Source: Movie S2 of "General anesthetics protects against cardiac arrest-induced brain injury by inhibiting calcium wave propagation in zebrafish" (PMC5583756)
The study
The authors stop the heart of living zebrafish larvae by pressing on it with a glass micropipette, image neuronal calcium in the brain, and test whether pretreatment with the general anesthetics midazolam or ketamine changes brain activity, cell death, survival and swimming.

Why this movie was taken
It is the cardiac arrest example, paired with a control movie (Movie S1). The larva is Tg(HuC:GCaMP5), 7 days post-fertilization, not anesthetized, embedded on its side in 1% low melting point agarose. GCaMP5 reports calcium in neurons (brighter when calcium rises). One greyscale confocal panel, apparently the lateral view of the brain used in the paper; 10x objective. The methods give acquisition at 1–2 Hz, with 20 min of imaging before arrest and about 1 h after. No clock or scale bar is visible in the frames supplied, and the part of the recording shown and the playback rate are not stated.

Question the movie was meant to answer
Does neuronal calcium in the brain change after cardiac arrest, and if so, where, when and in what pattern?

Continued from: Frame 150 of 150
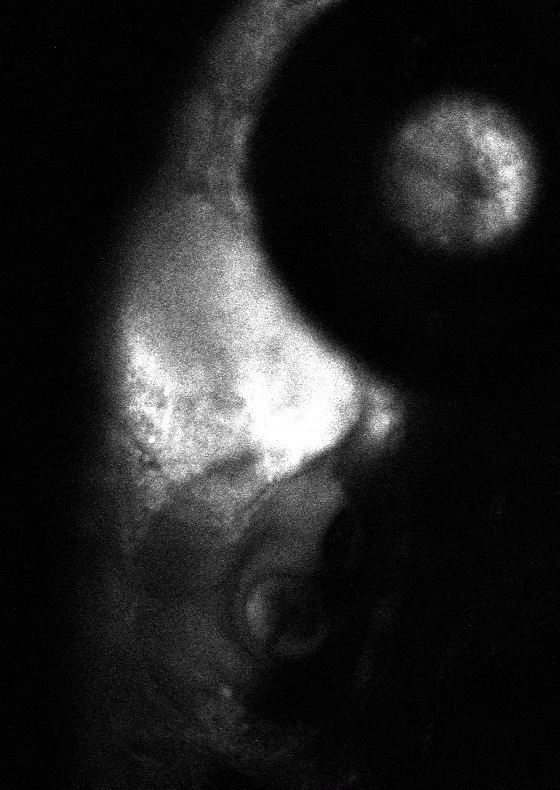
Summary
Neurons keep resting calcium low with ATP-driven pumps and Na⁺/Ca²⁺ exchange, so lost blood flow threatens both firing and calcium control. Brain GCaMP5 stays steady through frame 20, then ramps up in the ventral lobe, ventral tectum and adjoining hindbrain until frame 37. At frame 38 the rostral hindbrain and most of the ventral lobe saturate and the caudal hindbrain rises about sevenfold; the tectum and a presumed cranial ganglion follow at 39 and the forebrain by 41, suggesting mass depolarization passed between connected regions. The forebrain and caudal hindbrain lose over two-thirds of their gain by 49, while the caudal tectum, the hindbrain just behind it and the ventral lobe remain heavily loaded. Their decline is slow through frame 150, probably because removal only just outpaces entry. The ventral retina creeps up, jumps at 80, falls within six frames and later regains some signal, though sharper texture there suggests a focal or optical contribution. Failing energy supply explains this sequence best, but heartbeat, voltage and ATP are not visible. Times are frame numbers because the playback rate is unknown.

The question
Partly answered. Neuronal calcium changes dramatically: after a slow ramp, one large surge takes in the whole visible hindbrain and most of the ventral lobe (38), then tectum (39) and forebrain (41). Recovery is regional, early at both ends and late in the middle. The retina jumps separately at 80. No second brain-wide wave appears. The control movie shows no regional surge, ramp or saturation, only small fluctuations and brief single-cell transients, so the surge is not ordinary activity in this preparation.

The frames do not mark arrest, so they cannot establish the delay or, alone, that arrest rather than the manipulation itself caused the surge. Outlines around the ear brighten in place at the onset, and the tissue drifts slightly only afterwards, so movement does not explain the surge. Saturation hides peak size, and unknown timing prevents a speed estimate. The caudal-to-rostral order is opposite to drug-induced seizures in larval zebrafish (PMC6424556), which weakly favours spreading depolarization.

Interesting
First, one cell behind the ear, at the edge of the caudal hindbrain or in a ganglion, flashes a few times before the surge, then every three to six frames after it, and stays bright from 115. It may be a neuron that keeps firing after the surge and then loses calcium control. The pattern is clear; its cause is not, and frame sampling could distort the rhythm. Electrical recording with faster imaging would test this.

Second, the caudal hindbrain is recruited in the first frame of the surge yet recovers almost fully, while the caudal tectum, rostral hindbrain and ventral lobe do not. Those neurons may carry more calcium or have less pumping reserve. Lower-gain imaging with pH and ATP sensors would separate clearance, acid quenching and energy failure.

Third, the ventral retinal crescent jumps about forty frames after the brain. It could have a separate oxygen supply or threshold, or respond to light. I am confident of the jump, not of its cause. Imaging in infrared darkness, varying bath oxygen and cutting the optic nerve would test these.

Fourth, a cluster between eye and ear, possibly the trigeminal ganglion, rises several-fold at 39, with the tectum, and keeps about half its gain at 150. Its sudden onset makes a real calcium rise likelier than movement, though some light may scatter from the lobe. A ganglion marker and volumetric imaging would settle its identity.

